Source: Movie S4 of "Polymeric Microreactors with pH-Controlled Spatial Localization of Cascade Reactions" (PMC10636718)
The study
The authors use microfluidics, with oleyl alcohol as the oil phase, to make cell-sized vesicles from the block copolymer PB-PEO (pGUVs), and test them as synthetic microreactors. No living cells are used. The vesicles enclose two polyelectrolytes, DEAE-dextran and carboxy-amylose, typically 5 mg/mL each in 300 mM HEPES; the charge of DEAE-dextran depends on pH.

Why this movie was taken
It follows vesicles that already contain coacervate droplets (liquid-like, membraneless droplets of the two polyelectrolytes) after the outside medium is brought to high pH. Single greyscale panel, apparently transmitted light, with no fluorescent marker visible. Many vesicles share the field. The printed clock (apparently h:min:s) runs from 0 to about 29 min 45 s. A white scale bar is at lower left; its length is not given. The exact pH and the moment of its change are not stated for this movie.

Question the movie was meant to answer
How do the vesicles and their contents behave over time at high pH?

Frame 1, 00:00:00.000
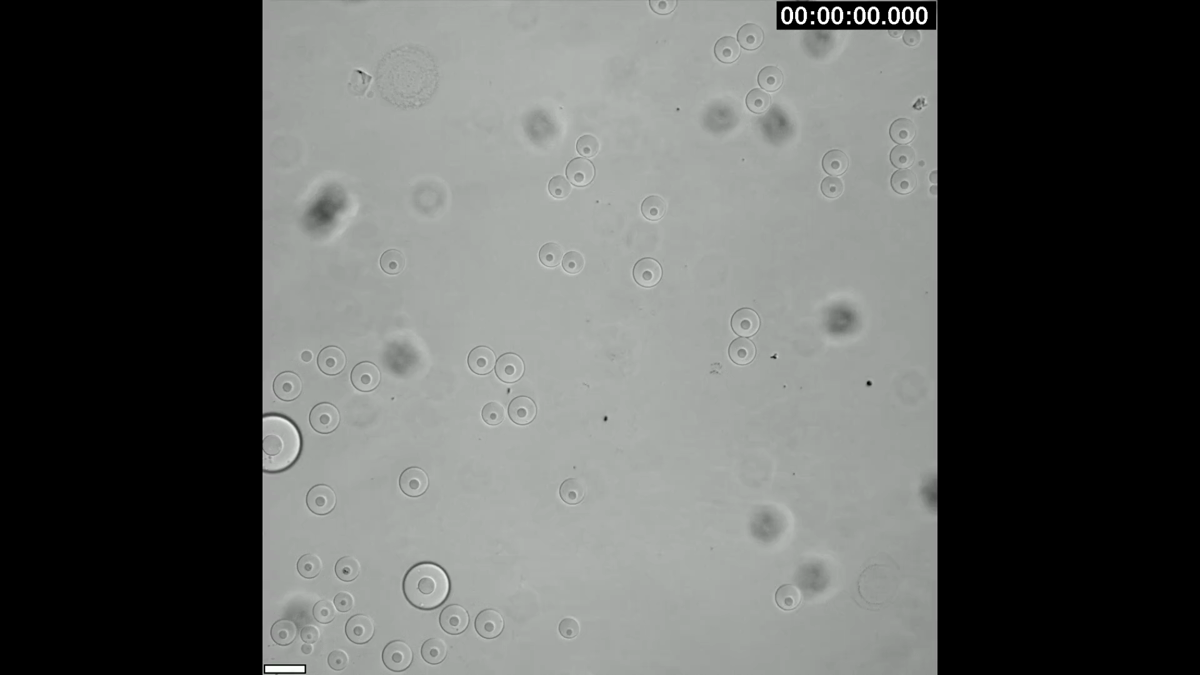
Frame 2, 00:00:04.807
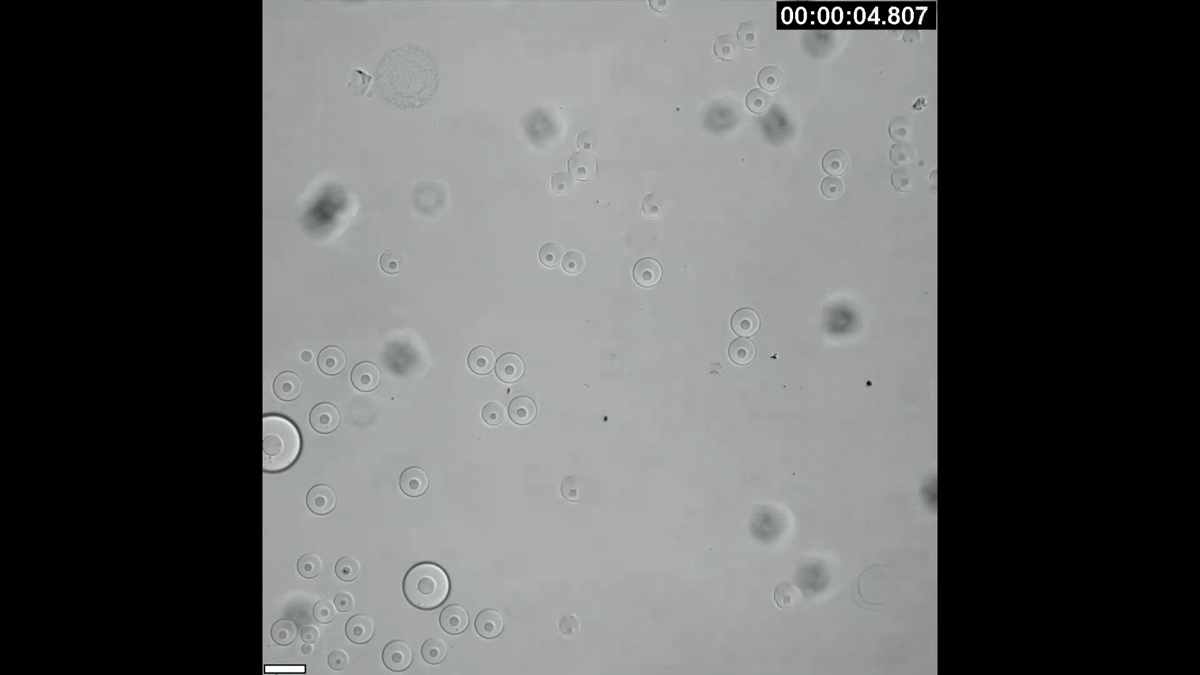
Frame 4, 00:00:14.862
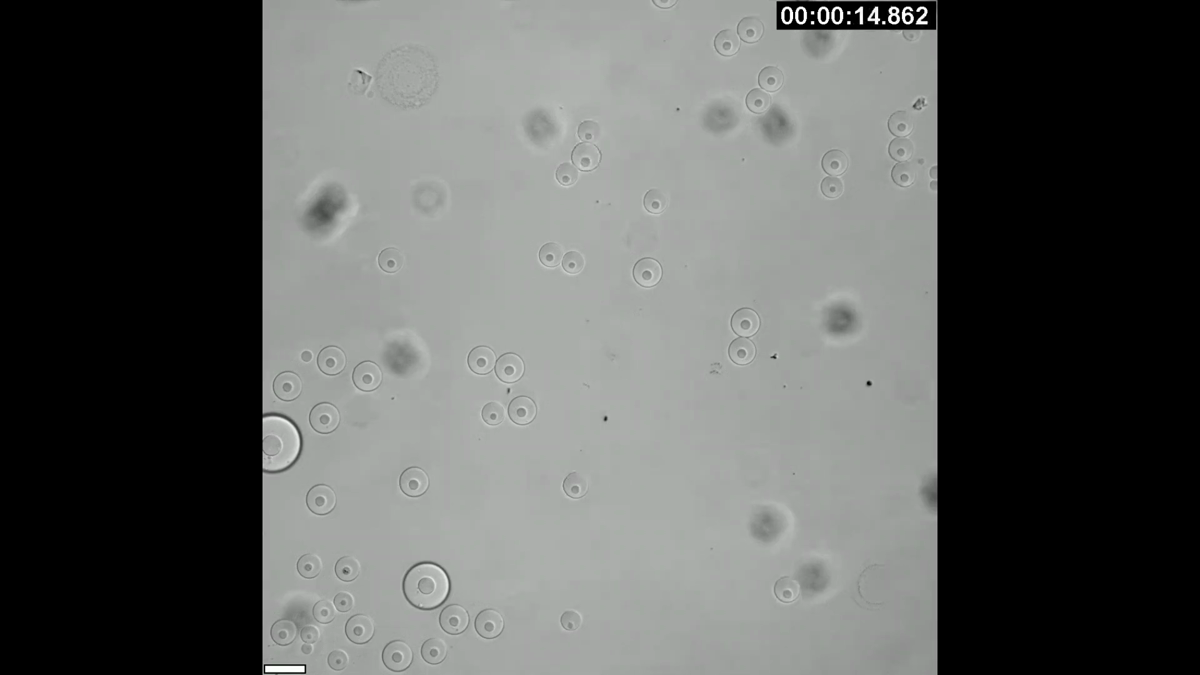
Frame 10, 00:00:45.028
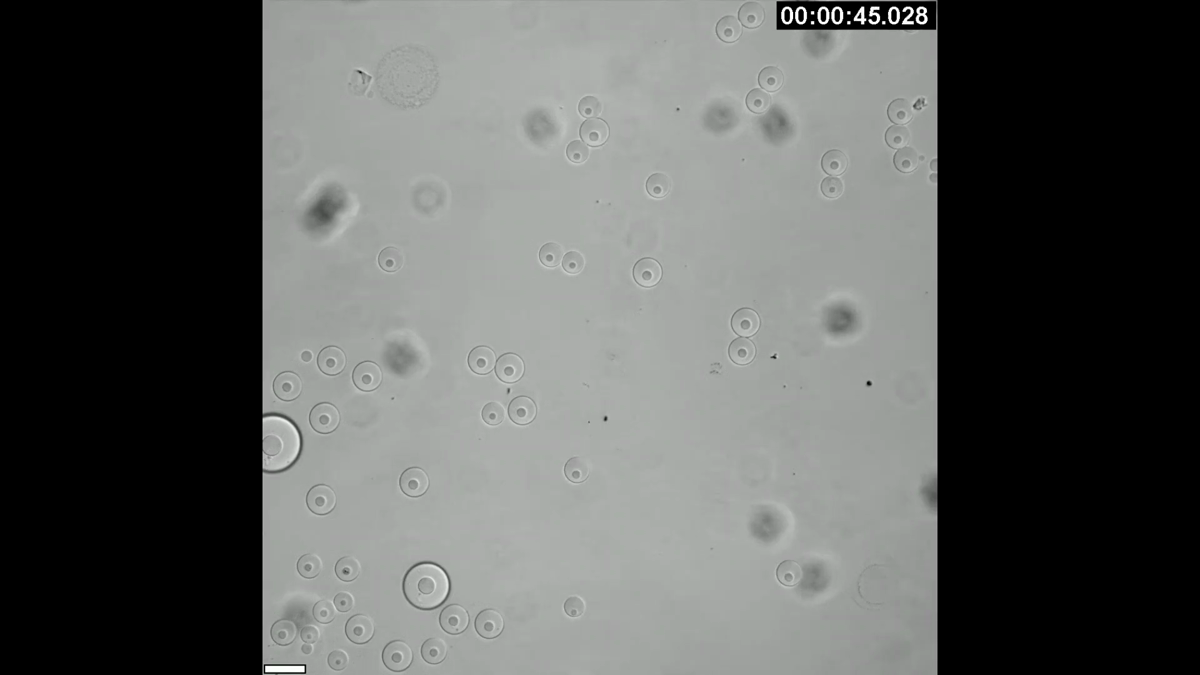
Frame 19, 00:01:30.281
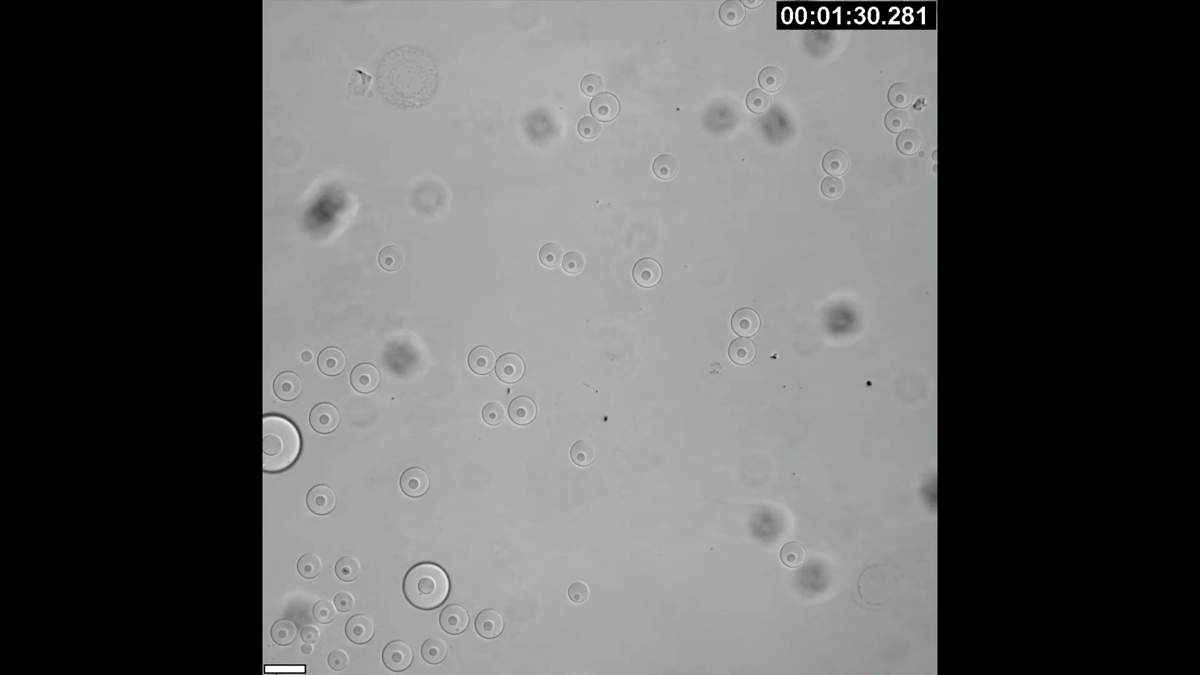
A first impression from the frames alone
Survivors take about a quarter more apparent membrane area yet look round throughout. A 12% gain in width means about 25% more area for a sphere, and the survivors hold it for over 17 minutes. Outlines are circular before and after, with no visible slack, folds or tubes. A block-copolymer membrane held at that strain would be under large tension. Alternatives are excess area hidden by flattening along the viewing axis, or a reservoir such as oleyl alcohol or surplus copolymer in the wall feeding new area. The notes say the low-pH movie shows about 7% shrinkage in what seem to be the same vesicles, so the wall may store and release area reversibly.

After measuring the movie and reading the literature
Polymer vesicles regain lost surface, staying round
Back in alkaline solution, 16 of 17 clearly measurable artificial polymer cells widened by about 12% (about 25% more surface if spherical) while looking round from above, but roughly half to three quarters of this was size lost in the preceding acid step, and where the spare wall was kept was not seen.

What could not be tested comes first. The movie has no depth information, wall label or osmolality values, and the free-drifting control failed. True membrane area and any hidden store are therefore untested.

The widening itself is real. Of 17 vesicles with trustworthy rim fits, 16 widened by 11.8-12.7% in radius and one overlapped vesicle by 10.7%. If they are spheres this is about 25% more surface. In 8 of 14 the outline is circular to half a per cent before and after, and in 13 of 14 to 1.4%. Twelve of twelve long tracks hold the new size to half a per cent. Three edge definitions agree in six of six vesicles, so optics are not the cause.

The starting point is a deflated vesicle. The low-pH movie S3 ends on the same field, and six of six matched vesicles agree within 1% in radius. They had shrunk by 6-8% from S3's first frame. Return to that size accounts for 47-76% of the apparent area gain. The rest goes against simple recovery: six of six finish 2-6% wider than S3's first frame. S3 was already shrinking there, so the original size may have been larger, but only extrapolation says so.

The first reader's reversible storage idea is thus partly supported. Starting oblate cannot explain a wider outline (geometry). Elastic stretch alone would exceed the 20% critical strain of a similar, longer copolymer, although a part of the gain may be elastic. Area kept below resolution is likely but inferred; no reservoir is visible. The main surviving rival is flattening of spheres onto the glass: all 14 vesicles tested moved less than 10 px. Against it, smaller vesicles gain slightly more and one oil-walled drop changes size in the same directions, though by different amounts.

Three tracked vesicles burst at gains of about 2, 8 and 11%, so there is no single bursting strain. Swelling begins before droplets visibly dissolve and three quarters of it follows; this does not settle whether coacervation or ion exchange drives it.

The paper reports the shrinkage and plots the recovery in Fig 3c, as +17% against 12% here. Figs S20 and S21 add no vesicle-size data. Area is not discussed in what I read. Lipid vesicles store and return area in buds (PMC10859933) and keep it in nanotubes (PMC6465328). What remains new is a nearly uniform, featureless version in a block-copolymer wall, one cycle in one field.

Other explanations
(1) Oblate vesicles rounding up (the stated refuter): rejected by geometry. An oblate spheroid of equatorial radius a has area at most 4*pi*a^2, so rounding up cannot hide the gain. About 1%.
(2) Upright prolate at the start: needs aspect about 1.37 in every vesicle with circular outlines. About 3%.
(3) Spheres flattening onto the glass at high pH, c/a about 0.7, near-constant area and volume: NOT excluded. All 14 vesicles in a check moved under 10 px, so all may be near or on the surface; the drifting control failed (only d12, 1.136, tracked past the swelling, with uncertain identity). Against: smaller vesicles gain slightly more, opposite to flattening by weight, and one oil-walled drop also shrinks in S3 (25.98 to 23.25 px) and grows in S4 (23.21 to 24.46 px by frame 97), though its amounts do not equal the vesicles'. About 15%.
(4) Elastic stretch alone: above the cited critical strain from the deflated size, and 3 of 3 bursts occurred at different gains (2-11%). About 10%.
(5) Residual oleyl alcohol alone supplying area: 0.9-1.4 wt% looks too little; local pockets untested. About 5%.
(6) Focus/contrast artefact: 6 of 6 edge tests against it.
(7) Coacervation drives the size change (paper's view): cannot be ruled out. In 4 of 4 about half the S3 shrinkage was done by frames 41-60, but g and w already showed some interior texture then, and invisible complexation could come earlier. Ion exchange during buffer titration is an untested alternative.

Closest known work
Nearest: PMC10859933 (opened, passages): lipid GUVs deflated then re-inflated store excess area in about 2 um buds, some of which is given back. Same: reversible area buffering. Differs: lipid, reservoir imaged.
PMC6465328 (opened, passages): deflated lipid vesicles holding PEG/dextran keep missing apparent area in nanotubes. Differs: lipid; tubes imaged.
PMC4813965 (opened, passages): PBd33-PEO20 critical strain 0.20 +/- 0.03; longer chain, no oil.
PMC13173656 (opened, passages): PB-b-PEO/oleyl alcohol walls are more fluid; area storage not in passages read.
PMC9440086 (opened, passages): Pluronic polymersomes swell with ion entry; used for permeability.
PMC6081385: search abstract only.
What is left as new: a quantified, nearly uniform, optically featureless area cycle in a block-copolymer wall; the store is not shown.

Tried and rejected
A check returned nothing and a check was too slow; the fit was rewritten in a check. Automatic seeds on clock digits and inner droplets were discarded. A check's summary line (n = 16, mean 1.144, r = -0.36) mixed in bad fits and is replaced by a check. The earlier claim of no size trend was wrong and is withdrawn. Drifting-vesicle control attempted in a check: 9 of 12 candidate drifters gave 11 frames or fewer, 2 ended by frame 27, d12 uncertain; the control is not achieved. Tracks a and u first ended through movement and were recovered, both giving the usual gain. No buds or tubes seen in 3 enlarged vesicles, which cannot exclude sub-resolution ones. S3 also shows slight re-swelling (about 1-1.5%) late at low pH in 5 of the 6 (c's track ended early), unexplained. Movie bar length unknown, so ratios only.

